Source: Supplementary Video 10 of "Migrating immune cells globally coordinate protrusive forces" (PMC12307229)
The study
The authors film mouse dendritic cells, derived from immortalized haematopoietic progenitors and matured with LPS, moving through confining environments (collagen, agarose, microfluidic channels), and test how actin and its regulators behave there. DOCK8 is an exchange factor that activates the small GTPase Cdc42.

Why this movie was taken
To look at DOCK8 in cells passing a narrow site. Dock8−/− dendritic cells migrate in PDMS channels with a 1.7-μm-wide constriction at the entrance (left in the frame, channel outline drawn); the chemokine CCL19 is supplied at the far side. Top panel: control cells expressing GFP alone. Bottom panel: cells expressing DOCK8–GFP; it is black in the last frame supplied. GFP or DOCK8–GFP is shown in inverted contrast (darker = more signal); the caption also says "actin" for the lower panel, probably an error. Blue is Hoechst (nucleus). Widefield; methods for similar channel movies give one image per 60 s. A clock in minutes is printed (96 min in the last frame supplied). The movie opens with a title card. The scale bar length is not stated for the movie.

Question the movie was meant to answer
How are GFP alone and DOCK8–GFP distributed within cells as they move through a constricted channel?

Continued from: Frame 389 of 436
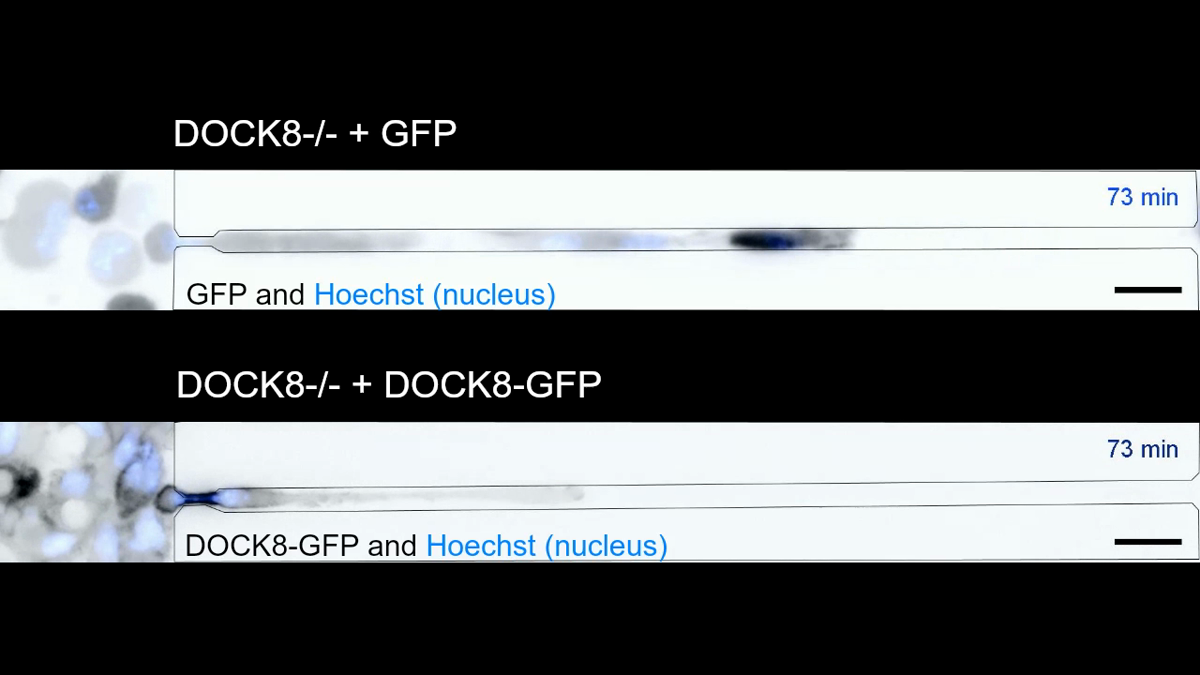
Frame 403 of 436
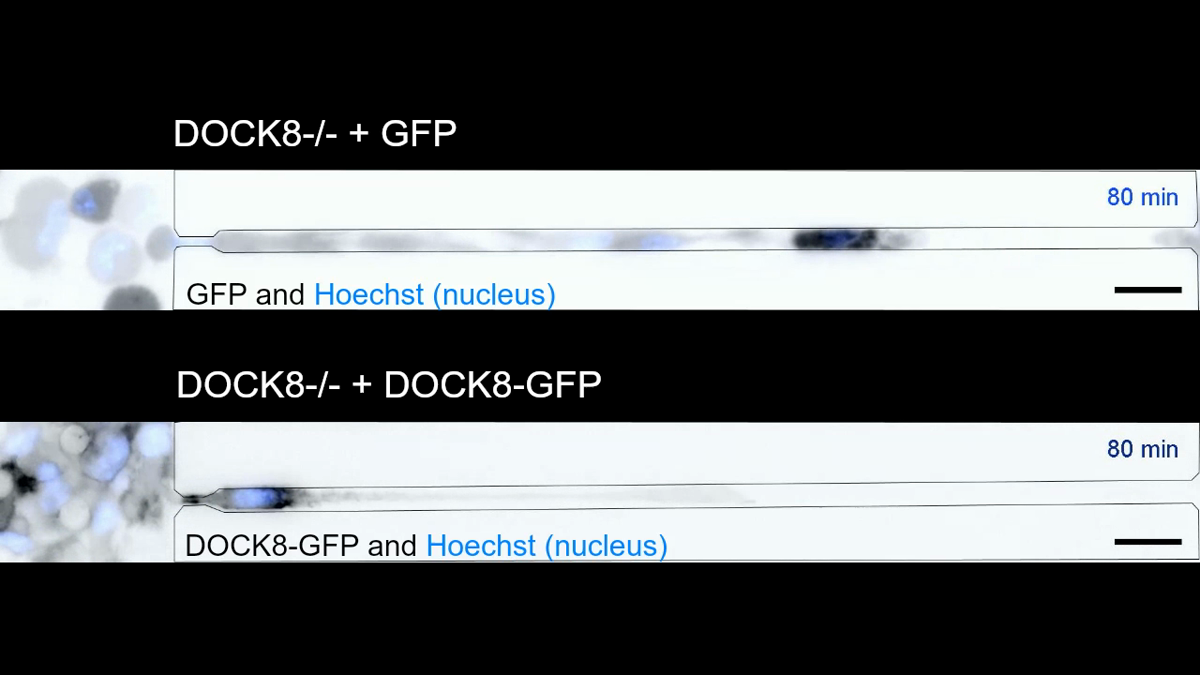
The DOCK8–GFP cell frees its nucleus: after slow creep, the nucleus snaps through between 77 and 78 min, while DOCK8 lags behind it. Until 77 min the nuclear waist stays pinched and densely flanked by DOCK8, a rounded rear remains outside, and the pale front keeps lengthening. At 78–79 min, with the nucleus already beyond the pore, dense DOCK8–GFP sits in the rounded rear just outside and in the neck that joins it. This rear then collapses into a thin tail, leaving a DOCK8-rich remnant in the pore at 80 min. Such abrupt release fits a nucleus whose widest part has cleared, probably helped by rear contraction.

By 80 min DOCK8–GFP also surrounds the nucleus and is densest just ahead of it. This tempers the earlier view of retention by compression alone: a central pool carried near the nucleus could also have looked fixed while the nucleus was stuck, although cytoplasm is thicker here too.

The GFP-only leader resumes its advance toward CCL19, fastest near the end, sending out a pale new front. At their pore the DOCK8-deficient nucleus remains wedged as a thin strand through 80 min, and free GFP stays weak there while filling the cytoplasm on both sides.

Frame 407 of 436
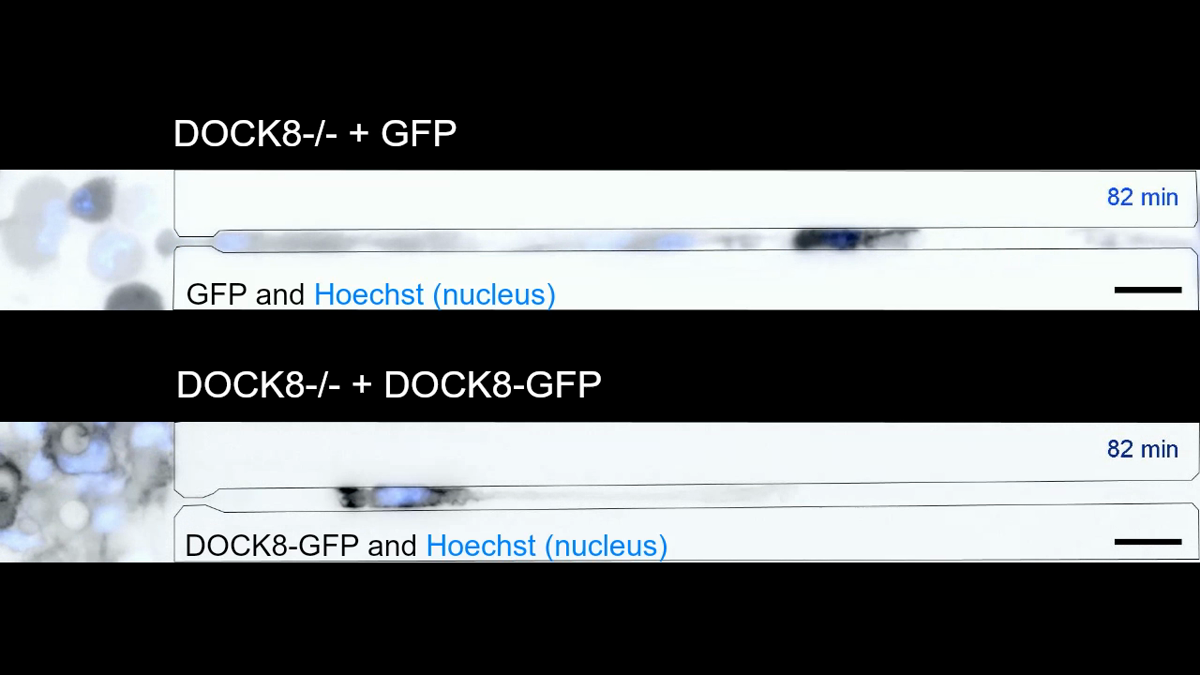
The DOCK8–GFP cell, free of the pore, recoils forward: by 82 min its nucleus has moved about two scale-bar lengths while the front tip gains little, so the cell shortens. Stored tension and rear contraction, probably by myosin II, would explain this. By 81 min the pore is empty of DOCK8–GFP, so the remnant was the trailing tail and nothing stays anchored there. DOCK8 now forms a dense rear cap, separated from the nucleus by paler cytoplasm, plus a pool ahead of the nucleus. Enrichment therefore does not require the pore; rear packing may contribute.

The wedged GFP-only cell also releases its nucleus, which leaves the pore at 81–82 min and stops just beyond, with a rounded rear still outside. Free GFP remains paler in the narrow gap than in the cytoplasm on either side, even once Hoechst has left it, which fits DOCK8-specific enrichment, though expression is low.

The GFP-only leader's nucleus holds still while its front extends. A faint process reaches toward it from the CCL19 end, perhaps another cell entering.

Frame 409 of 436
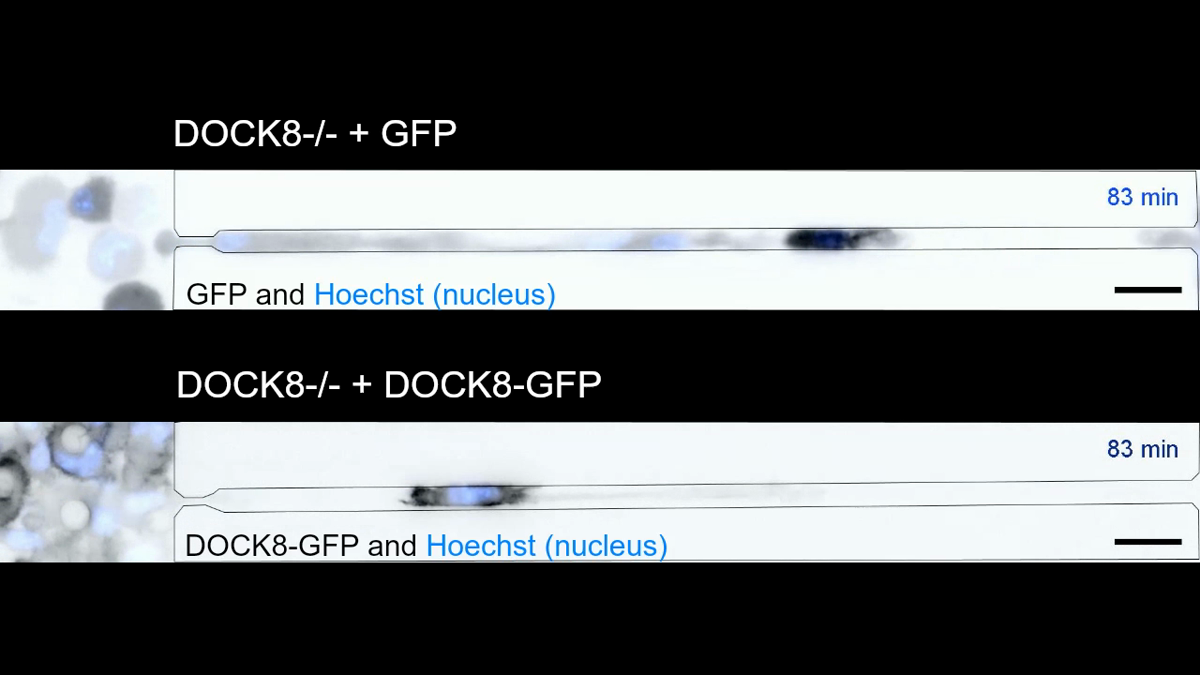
The DOCK8–GFP cell keeps surging toward CCL19, carrying nucleus and rear forward together by about one scale-bar length in a minute, while its thin front gains roughly half that. The cell therefore keeps shortening, as expected if rear contraction, probably by myosin II, is still pulling in a body that was stretched during the long stall.

DOCK8 travels with the cell body. The dense rear cap loosens and the paler gap between it and the nucleus fills in, with a short tail trailing behind, so the cap was probably a transient product of rapid retraction. Signal persists along the nuclear flanks and just ahead in this wider channel, which again argues for a mobile central pool that compression may enrich but is not needed to maintain.

The newly emerged GFP-only cell keeps its nucleus just beyond the pore, so release does not always trigger a sprint. The GFP-only leader slips back slightly, and the process at the CCL19 end withdraws, weakening the idea of a cell entering there.

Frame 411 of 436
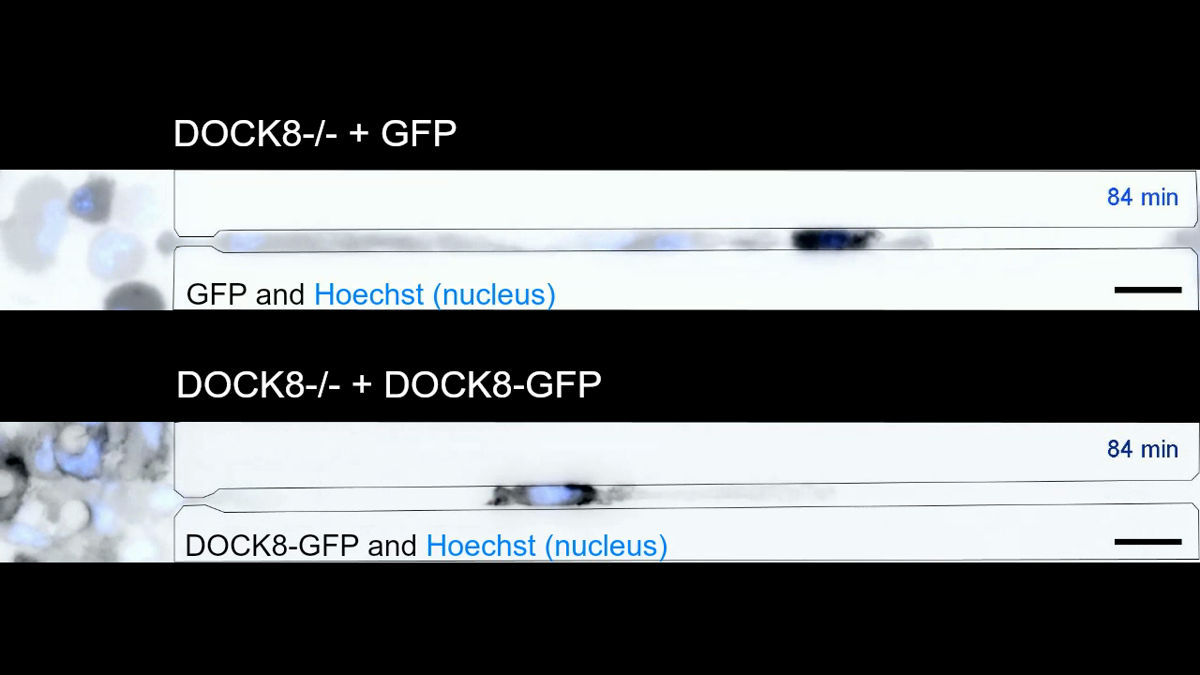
The DOCK8–GFP cell keeps running toward CCL19 while DOCK8 gathers at the front of the nucleus. Nucleus and rear again advance by slightly more than one scale-bar length in a minute, but the pale front tip barely gains, so the stretched body is still being gathered in, probably by myosin II contraction. Meanwhile DOCK8–GFP condenses into a dense cap hugging the nucleus's leading side, while the rear pool persists.

The channel is uniformly wide here, so the cap is not a response to the pore. The nucleus moving up against cytoplasm ahead of it could pack or recruit DOCK8, perhaps supporting actin assembly there; greater local thickness may add signal. This is further evidence for a mobile central pool that reorganises within a minute.

The GFP-only leader's nucleus barely moves as it pushes a pale lobe ahead. The newly emerged cell edges its nucleus forward and extends its front, and the process at the CCL19 end withdraws further.

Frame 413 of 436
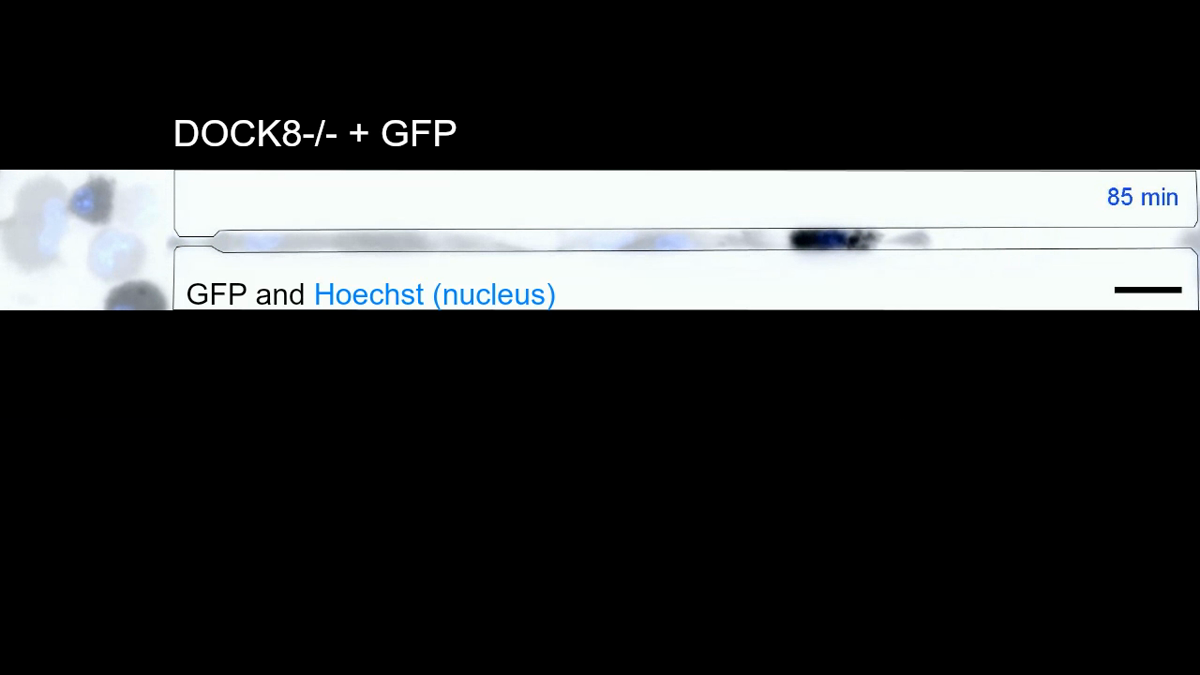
The newly emerged GFP-only cell pulls in its rear: the rounded bulge left outside the pore at 84 min is drawn into the gap by 85 min, joined by a neck to the cell body beyond. This is rear retraction after nuclear passage, probably by myosin II contraction, rather than a new cell entering. Free GFP in the narrow gap is paler than in the cytoplasm beyond, so a retracting rear does not by itself produce a pore build-up in this weakly expressing cell. In the DOCK8–GFP cell, the comparable tail was still DOCK8-rich as it left the pore.

The nucleus of this GFP-only cell edges a little farther from the pore, still creeping rather than sprinting. The leader's nucleus stays put while its front turns patchier, and the process at the CCL19 end withdraws slightly again.

The DOCK8–GFP record ends after 84 min, so whether the cap ahead of the nucleus persists, and whether that cell keeps running, cannot be known from this movie.

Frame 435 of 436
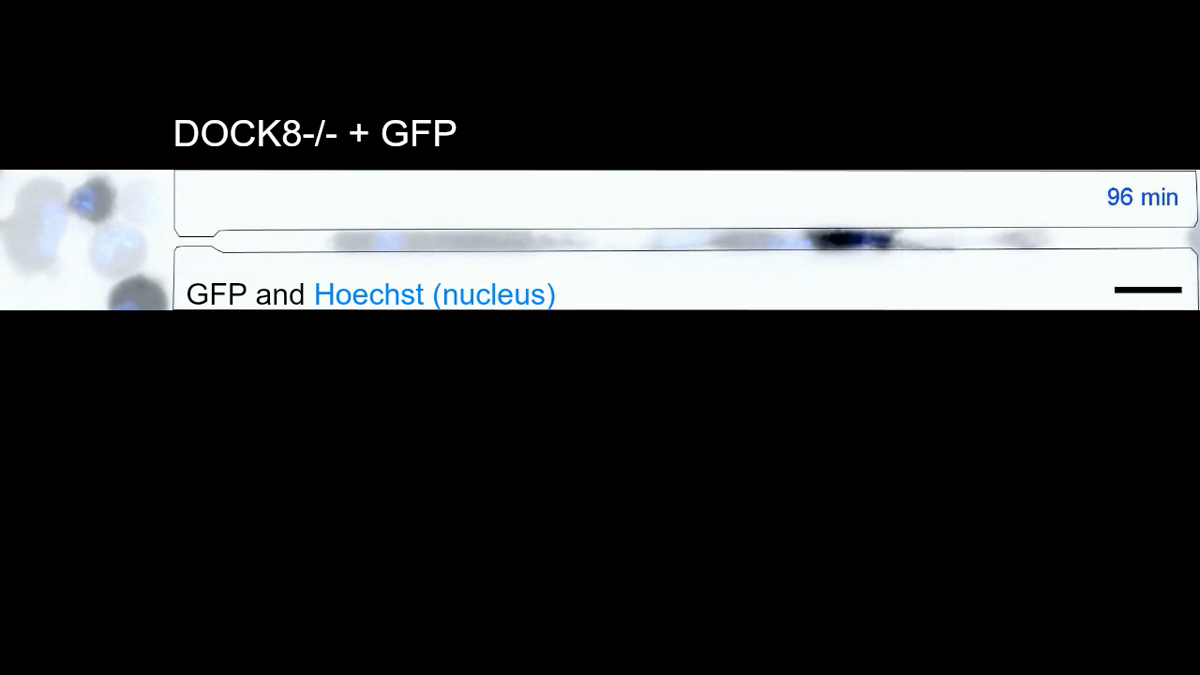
The DOCK8-deficient GFP-only cells now move toward CCL19, and the pore empties as the newly emerged cell withdraws its tail. The tail thins to a wisp in the pore at 87 min, lies just beyond it by 88 min and is then drawn up to the cell body, and no new cell follows. That cell's nucleus and rear advance about two scale-bar lengths while its front gains less, so it shortens, probably by rear contraction. It does so steadily over about ten minutes, far more slowly than the DOCK8–GFP cell moved in its first minutes of release.

The strongly expressing leader slips back until 88 min, then recovers and finishes ahead of its start, while two paler nuclei close up behind it and one reaches its rear. Free GFP shifts behind the leader's nucleus and briefly forms a dense knob ahead at 94 min, so uneven signal in the wide channel is not unique to DOCK8–GFP. This weakens the late DOCK8 cap as evidence of recruitment, but not the long-lasting waist enrichment. A pale tip grows out ahead of the leader and is still joined to it by a faint strand at 94 min, so it is probably tethered rather than shed.

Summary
Dendritic cells following CCL19 must deform the nucleus to enter a narrow channel. In immature dendritic cells this needed Arp2/3 actin around the nucleus, while myosin II mainly set speed (PMC4796365). DOCK8, a Cdc42 activator, may support actin where the cell is squeezed; neither Cdc42 activity nor actin was labelled here.

One DOCK8–GFP cell filled the pore with dense signal by 3 min, before its nucleus entered at 20–21 min. The signal nearly emptied from the pore at 12–13 min, as the front slipped back, and returned by 15 min. The nucleus stayed wedged for nearly an hour, while the front extended, retracted to a stub by 39 min and regrew. DOCK8 remained dense at the nuclear waist. The nucleus snapped through at 77–78 min, DOCK8 followed in the rear and tail, and the pore was empty by 81 min. The cell then shortened as it ran, until its record ended after 84 min.

GFP-only cells, lacking DOCK8, also got through. A dim nucleus that reached the pore at 16 min was out by 30 min, and a brighter cell's nucleus was wedged from about 43 to 81 min. The leader reversed from about 34 min, turned back toward CCL19 and finished ahead of its start.

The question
The movie answers this fairly well for a few cells. DOCK8–GFP concentrates in the pinched part of the cell, two to four times above the wider front before the nucleus arrives, and later around the nuclear waist (frame 333 is a good example). Free GFP spreads through the cytoplasm and is about half as strong in the pore as in the channel just before the brighter cell's nucleus enters. It stays weak through that cell's long wedge (frame 389), which is a matched control. The contrast supports DOCK8 enrichment beyond cell thickness. Limits are one DOCK8–GFP transit, low GFP expression, Hoechst overlap and separately scaled panels. Retraction also concentrates DOCK8, in the stub near 36–39 min and around the nucleus and rear after release, so a mobile central pool enriched by compression fits as well as strict recruitment to the constriction.

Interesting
First, the front collapsed and regrew while the nucleus stayed wedged and DOCK8 stayed dense, yet before the nucleus arrived the pore lost its DOCK8 for about two minutes. The wedged nucleus may therefore help hold it there; I am fairly sure of the sequence, not the cause. Inhibiting Arp2/3 during wedging, with actin and Cdc42 reporters, would test this.

Second, the DOCK8–GFP nucleus was wedged for about 57 min and a DOCK8-deficient one for about 38 min, so DOCK8 at the waist neither guaranteed quick passage nor was essential for it. In the study's LifeAct movie of the same channel type, a dendritic cell also filled the pore with actin before its nucleus, which then passed within a few minutes. That resemblance suggests DOCK8 and actin share the site. Imaging both in one cell, with many transits, would show whether DOCK8 leads actin or changes passage time.

Third, DOCK8 rearranged within minutes of release, forming a rear cap by 82 min and a cap ahead of the nucleus by 84 min. The change is clear but its meaning is uncertain, because GFP alone also formed a dense knob at 94 min. A volume dye in the same cell and photobleaching would separate binding from thickness. The pale pieces ahead of the GFP-only leader were probably tethered tips, since one merged back by 72 min and another had a visible strand at 94 min, so they are poor evidence for fragmentation.

